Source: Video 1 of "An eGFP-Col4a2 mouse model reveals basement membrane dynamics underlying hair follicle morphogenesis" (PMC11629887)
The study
The authors made knock-in mice in which the endogenous collagen IV alpha 2 chain (COL4A2), a core component of the basement membrane (the thin matrix sheet around tissues), is fused to eGFP. They film the basement membrane in living embryonic skin while hair follicles develop.

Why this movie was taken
It is part of the basic description of the imaging method, with no drug treatment or deliberate photobleaching described. Dorsal skin from E12.5 eGFP-Col4a2 embryos was embedded in collagen gel and grown as an explant, for about 3 days before imaging according to the methods. Green is eGFP-COL4A2, marking basement membranes; the caption says those of hair follicles, interfollicular epidermis and vessels are visible, but nothing is labelled in the frames. Single panel, 3D maximum projection of confocal stacks (Leica TCS SP8X). Images were taken about every 29 min 24 s; the printed clock (h:min:s) runs from 0:00:00 to 19:06:26. Scale bar 20 µm. The file holds more frames than time points, so some are repeats or near-repeats.

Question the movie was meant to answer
Can the tagged collagen be followed in living 3D skin over many hours, and what do the shape, position and brightness of the labelled basement membranes do over that time?

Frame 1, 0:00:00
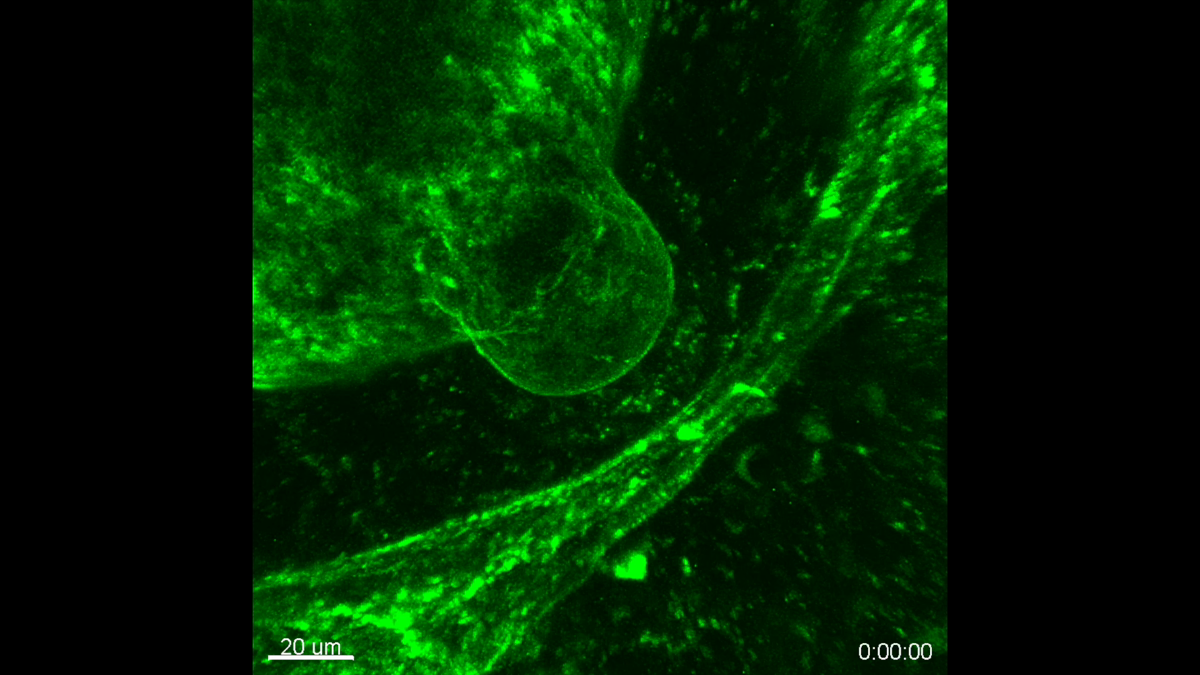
This explant of embryonic skin has epithelium and dermis separated by basement membrane, a thin sheet built on laminin and collagen IV networks. Cells assemble collagen IV trimers in the ER, secrete them and crosslink them outside, giving the sheet tensile strength. A growing follicle must therefore enlarge its covering by adding, remodelling or stretching matrix without breaking it. eGFP-COL4A2 reports where this collagen is and how much has accumulated, but steady brightness could hide balanced synthesis and loss.

At the start, a rounded epithelial bud, probably a young hair follicle, bulges about 45–50 µm wide into the dermis from what is probably interfollicular epidermis. A smooth, continuous rim encloses its tip, while the adjoining epidermal sheet is brighter and patchier. The rim is partly sharpened by projecting an edge-on sheet, so it need not be denser there. At the bud's base, a dark oval about 20 µm across, bordered by a strand of collagen IV, is probably the follicle's mouth seen obliquely: there bud and epidermis are one tissue, so no basement membrane spans it.

Beside it, a tube with two bright walls, widening at both ends, is probably a dermal vessel ensheathed by its own basement membrane. Dermal puncta crowd the space around the bud, where a dermal condensate would sit. In other embryonic skin, collagen IV strands surround that condensate and migrating dermal cells carry bright puncta (PMC10557719), so both are candidates; the brightest bodies remain unidentified.

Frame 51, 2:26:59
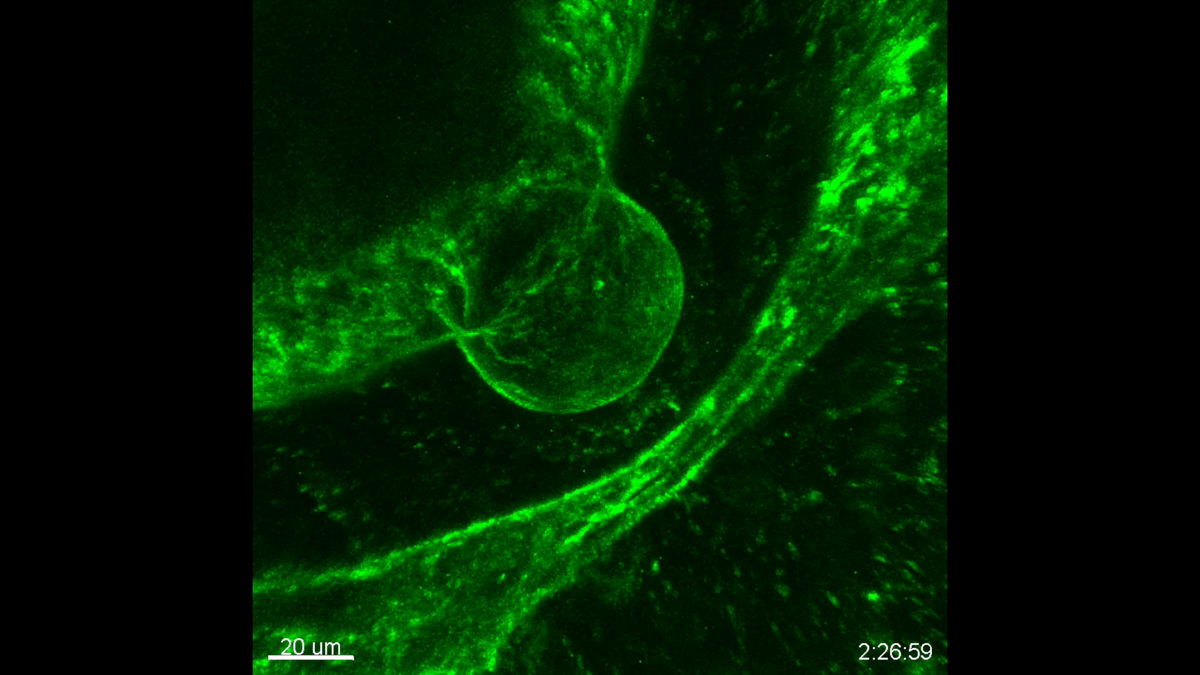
The bud is rounding up against its neck while its covering stays continuous. It is roughly 10% wider, about 52 µm, and the smooth shoulder on the side toward the vessel has been drawn into a crease within the first hour; the opposite corner, creased from the start, has sharpened. A strand now joins the two neck corners along the edge of the dark oval, with finer strands fanning into the bud. This fits the rim of the follicle's mouth, where the basement membrane bends from epidermis onto bud, with folds or aligned collagen IV running off it. Probably epithelial growth or rearrangement is pushing the bud outward while neck cells hold their width. The rim hardly brightens, so the sheet could be stretching, unfolding or gaining just enough collagen to keep pace.

The tip moved about 4 µm toward the vessel, but part of the epidermal edge shifted similarly, so true downgrowth is unproven. The patchy epidermal signal above the bud faded mostly in the first hour; tissue shifting out of the imaged depth could explain this without matrix loss.

The vessel's walls persist while patches between them reorganise into lengthwise streaks. The bright body beside it vanishes by about 1.5 h, suggesting a mobile or dying cell rather than fixed matrix, unless it left the imaged depth.

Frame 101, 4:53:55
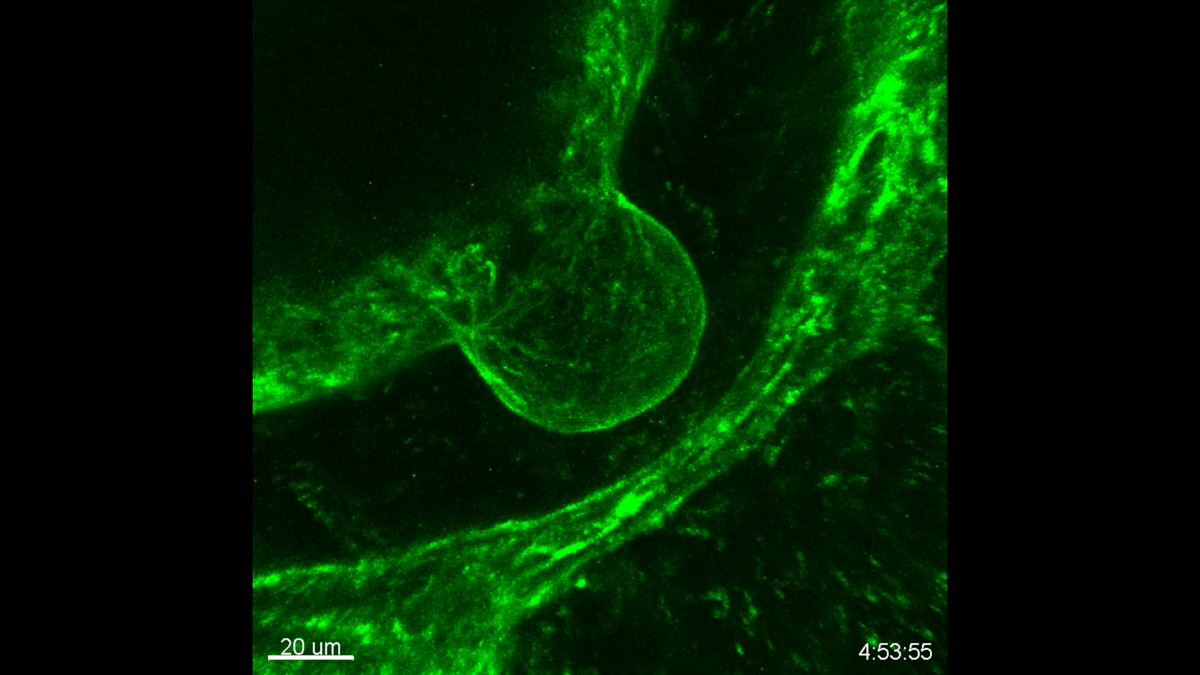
The bud is now growing down into the dermis, which the earlier frames left unproven. Its tip has moved about 6 µm toward the vessel while the neck shifted only 1–2 µm and kept its width, so the bud is roughly 4 µm longer, at about 1.5 µm per hour. Cell division, rearrangement or both could drive this; the collagen label cannot distinguish them.

The basement membrane enlarges with the bud without a visible gap, and its rim brightens rather than thinning out. The strand along the mouth breaks up and the dark oval fills with faint mesh, probably as the follicle's base turns or moves through the imaged depth. Meanwhile fine arcs follow the rim and the flank away from the vessel brightens. Folds may be opening to supply surface, although local collagen IV addition or a changed viewing angle could contribute.

The vessel's waist broadens gradually, its side facing the bud recedes slightly, and its bright inner patches keep rearranging. Vessel remodelling or pressure passed through the dermis could explain this. Short spurs on its outer wall appear, then largely disappear, probably cell processes or loose matrix.

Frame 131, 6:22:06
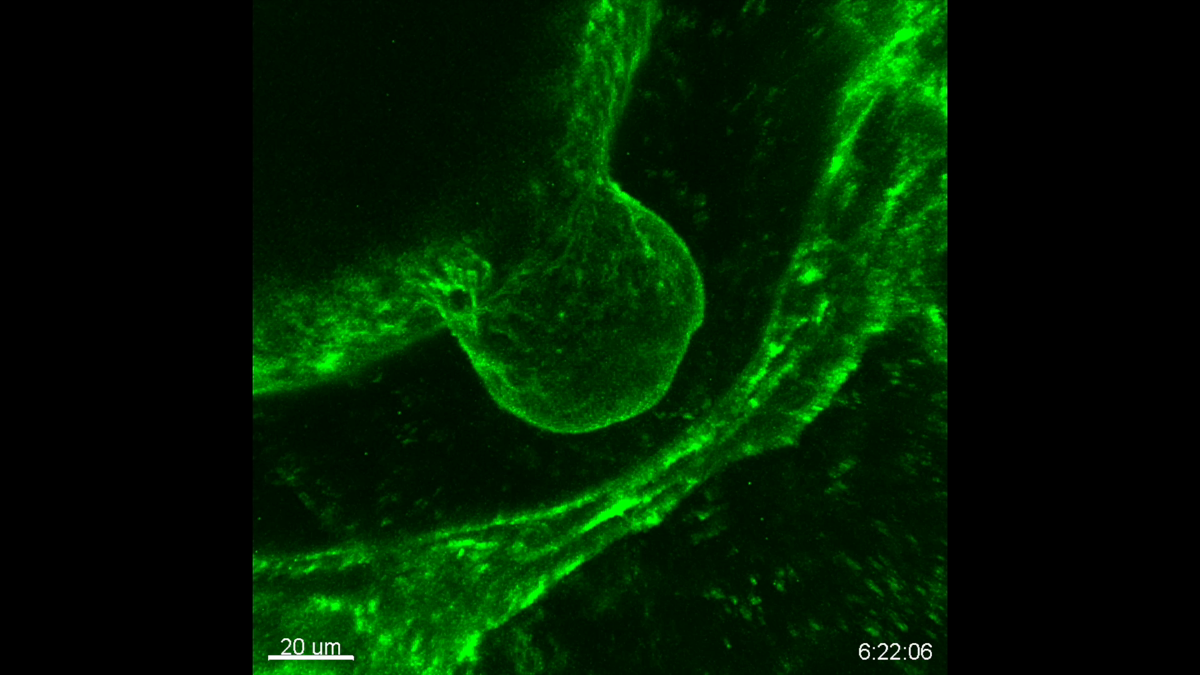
The bud keeps lengthening, but unevenly. Its neck and the adjoining epidermis drift about 3–4 µm away from the dermis while the tip holds position, so the bud gains roughly 3 µm, at about 2 µm per hour and slightly faster than before, with neck width unchanged. The flank facing the vessel flattens and a kink appears by 5:53 and sharpens by 6:22. Uneven push from epithelial cells, a local fold or contact with dermal cells could bend the sheet there; the rim stays continuous.

The tip's face becomes smoother, while strands at the neck persist and one near the vessel-side corner sharpens. Unfolding may therefore supply the tip, but the neck stays creased. At the opposite corner, a dark opening about 5 µm wide, ringed by collagen IV, emerges at 5:53. It could be a pocket between folds or a local perforation.

The vessel's wider segment loses its dense mesh and its outer wall sharpens into a pointed edge, probably by wall remodelling, though a depth shift could contribute.

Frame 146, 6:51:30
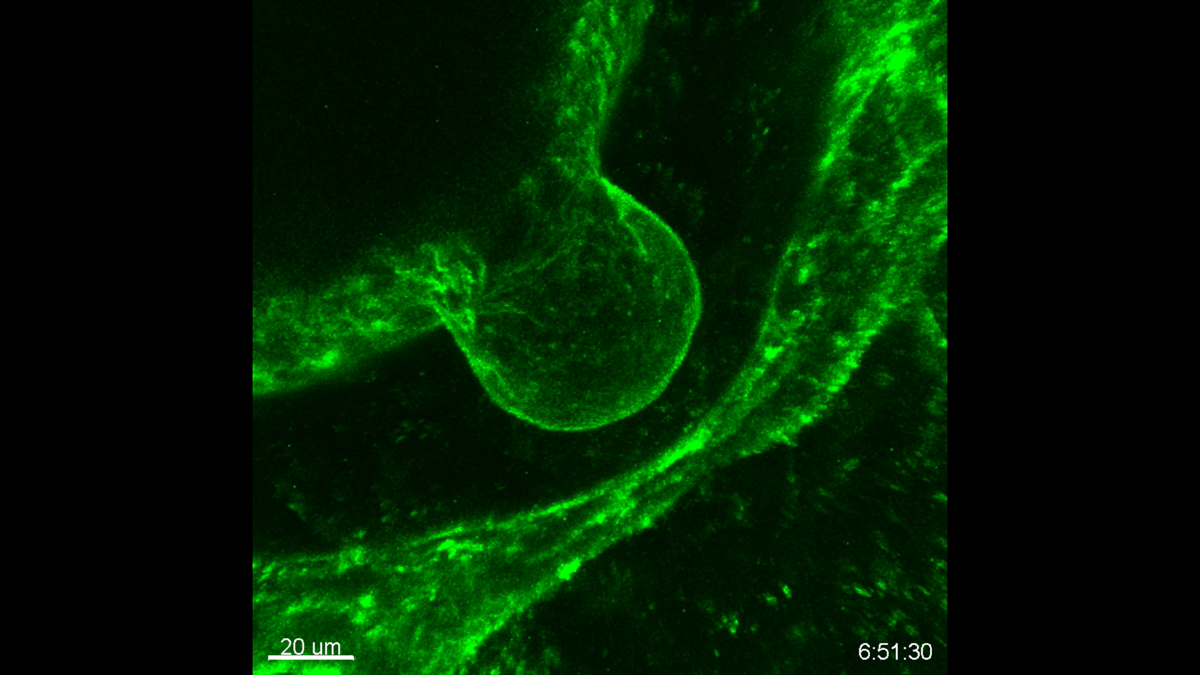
The follicle's basement membrane relaxes back to a smooth curve: the kink on the vessel-side flank is gone within this one interval, and the flattened stretch bulges outward again without a visible break. A dent that lasts only about an hour argues against a fixed crease and favours a passing local force, perhaps an epithelial cell changing shape or dividing, or a dermal cell pressing on the sheet. A flexible, crosslinked sheet could recover this way without new collagen IV.

The opening at the far neck corner has also lost its clear ring, and crumpled strands now occupy the site. Shifting folds explain this most simply, though a small hole closing, or a change in depth, remains possible. The bud itself barely lengthens, its tip moving less than 1 µm, so growth is pausing or too small to resolve here.

The vessel wall facing the bud bows roughly 2 µm toward it around a dark oval pocket, perhaps a cell body or a local widening of the lumen. Its pointed outer edge blunts.

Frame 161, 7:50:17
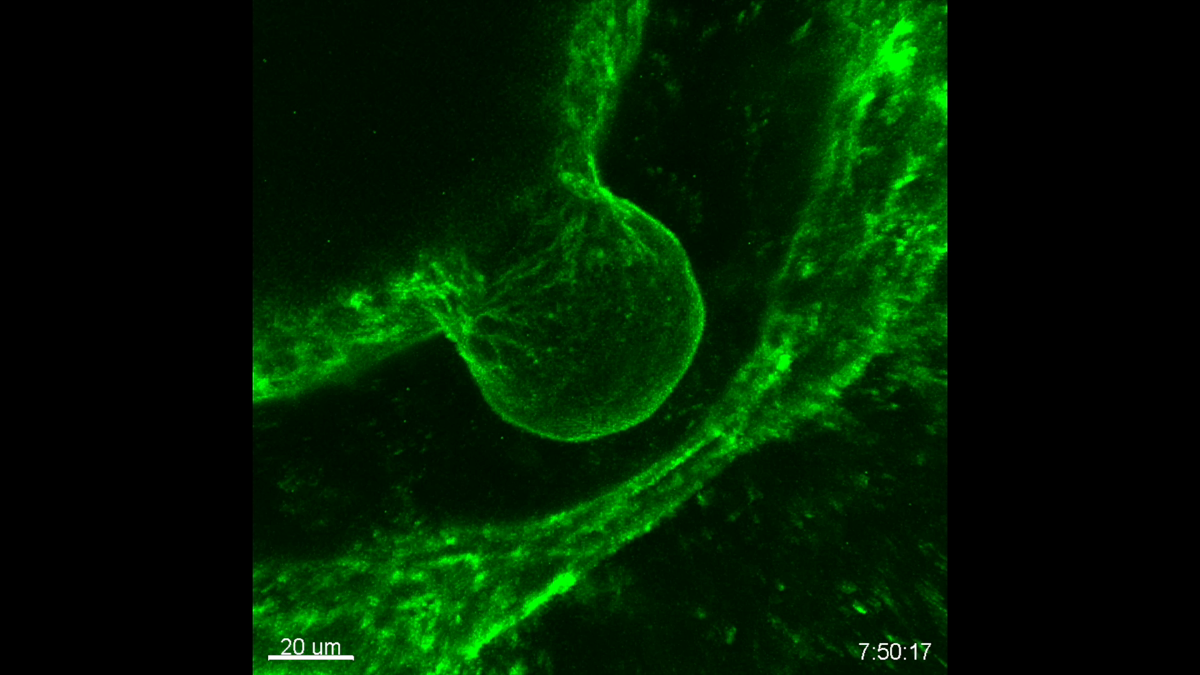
The follicle's neck is now folding more tightly while the bud advances with little true lengthening. The tip moves about 2–3 µm deeper into the dermis, but both neck corners shift roughly 2–3 µm the same way, so this hour is mostly bodily displacement, with a possible slow drift of the whole tissue.

At the vessel-side corner, the basement membrane tightens from a smooth bend into a pinched crease with a small bright loop, starting by 7:20. Strands radiating from both neck corners sharpen and branch, while the tip stays smooth. Probably neck epithelial cells constrict or are compressed, gathering the sheet into folds; collagen IV fibres aligned by tension could look similar. The earlier idea that folds steadily open to feed growth is therefore weakened at the neck.

On the vessel's far wall, a compact bright patch becomes a streak nearly 30 µm long. A collagen-rich perivascular cell elongating, or the wall turning edge-on, could explain it. The dark pocket in the bud-facing wall loses its outline, so it was transient.

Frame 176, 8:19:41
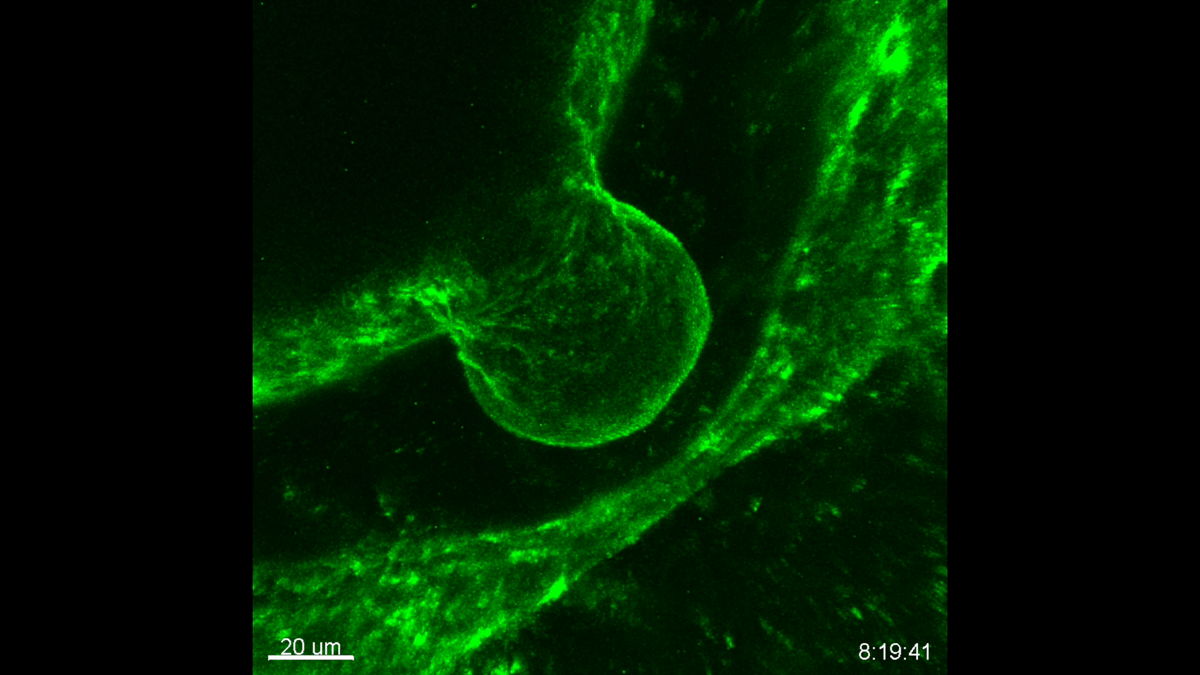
The follicle edges outward, but too little to show that lengthening has resumed. Its leading edge advances about 1–1.5 µm while the neck sinks by something under 1 µm, leaving a gain of about 0.7 µm, close to what one interval can resolve. The rim stays unbroken but becomes slightly angular: it comes to a blunt point facing the vessel, with a straighter stretch beside it. Uneven push from underlying epithelial cells could cause this, as in the earlier short-lived kink.

The neck's folds are rearranging. At the corner away from the vessel, a smooth flank gains a notch, and a bright line runs from it about 10 µm into the bud, probably where the basement membrane tucks inward. At the opposite corner, the small loop opens into a thinner, drawn-out strand, so folds can form and release within half an hour.

The vessel's far-wall streak shrinks to a short patch, favouring a temporary cell shape or viewing angle over lasting collagen IV deposition. The sharp line in its waist also dissolves into diffuse signal.

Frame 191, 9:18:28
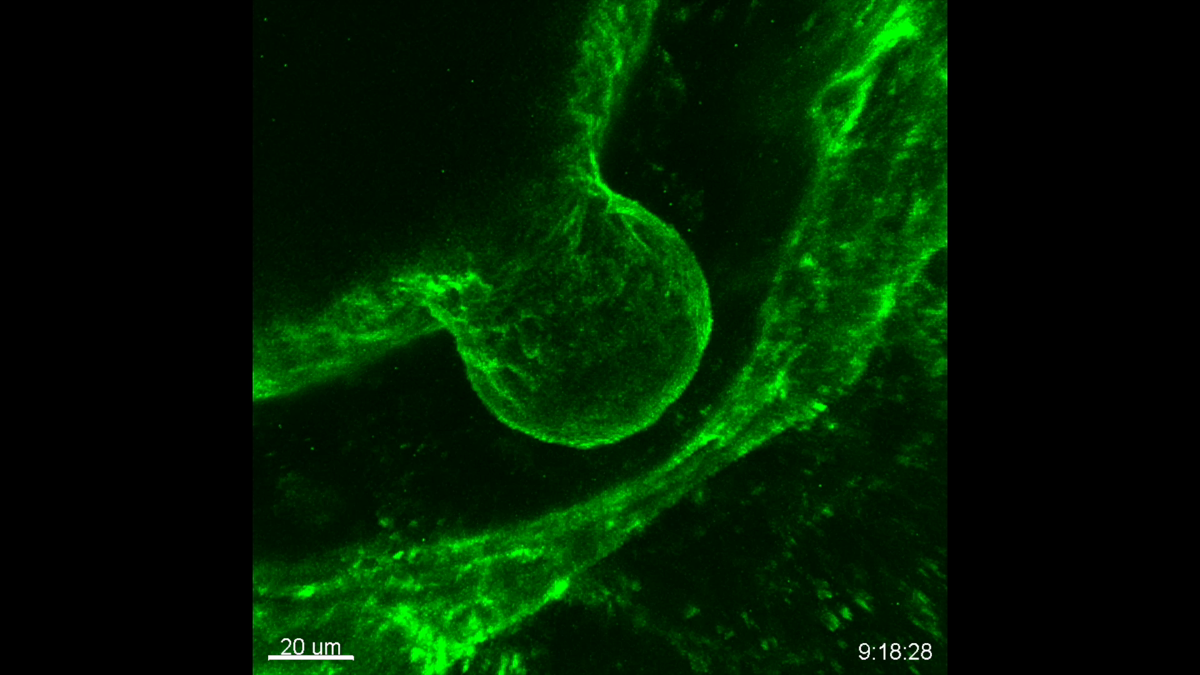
The follicle lengthens a little because its neck draws back, not because its tip advances: the leading edge moves less than about 0.5 µm in an hour while both neck corners retreat about 1 µm, giving a gain of about 1.5 µm. The blunt point and straight stretch round out by 8:49, another brief, reversible bend. At the neck corner away from the vessel, long radiating strands give way to short, branched ones and a small ring, probably as folds, and the tension across them, redistribute. The flank facing the vessel gains a broader band of fine arcs. This could be local collagen IV addition, or the sheet tilting so that more of it is seen face-on.

A faint side branch becomes visible on the vessel's outer wall, running about 40 µm into the dermis from what was a blurred stub. So much length within an hour favours an existing vessel entering the imaged depth over new sprouting.

The vessel's bud-facing wall opens a collagen IV-edged loop, roughly 10 by 15 µm, within the last half hour. A perivascular cell enclosed by basement membrane, or a small outpocketing, could explain it. Such speed favours existing matrix being displaced or coming into view over new assembly.

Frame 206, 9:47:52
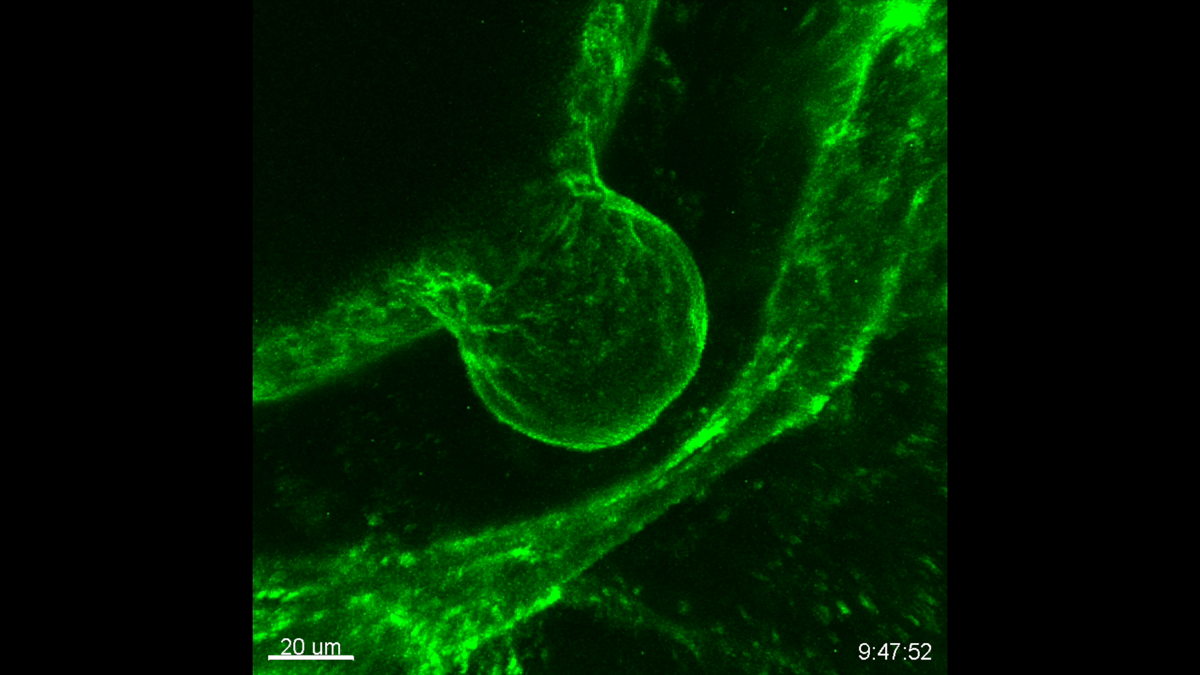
The follicle is refolding its neck rather than growing. Its vessel-facing side draws back about 1 µm and its deepest edge advances less than 1 µm, while the covering stays unbroken. At the vessel-side neck corner, the basement membrane gathers into a small ring about 5–7 µm across. At the opposite corner, the short branches and small ring give way to a strand running about 14 µm into the bud. Neck epithelial cells are probably shifting and re-tucking the sheet. Similar turnover at both corners suggests mobile folds, though fibres aligned by tension remain possible.

The vessel's collagen IV-edged loop is gone, leaving a straighter wall, so it was probably a passing deformation or perivascular cell, not a lasting outpocketing. Nearer the bud, a dark pocket roughly 14 µm wide becomes outlined inside the wall, perhaps another cell pressing on the matrix. The far wall near the waist becomes brighter and more continuous, and a streak brightens within the waist. Wall tilt or bunching explains this within half an hour more easily than new collagen IV, but local deposition is not excluded.

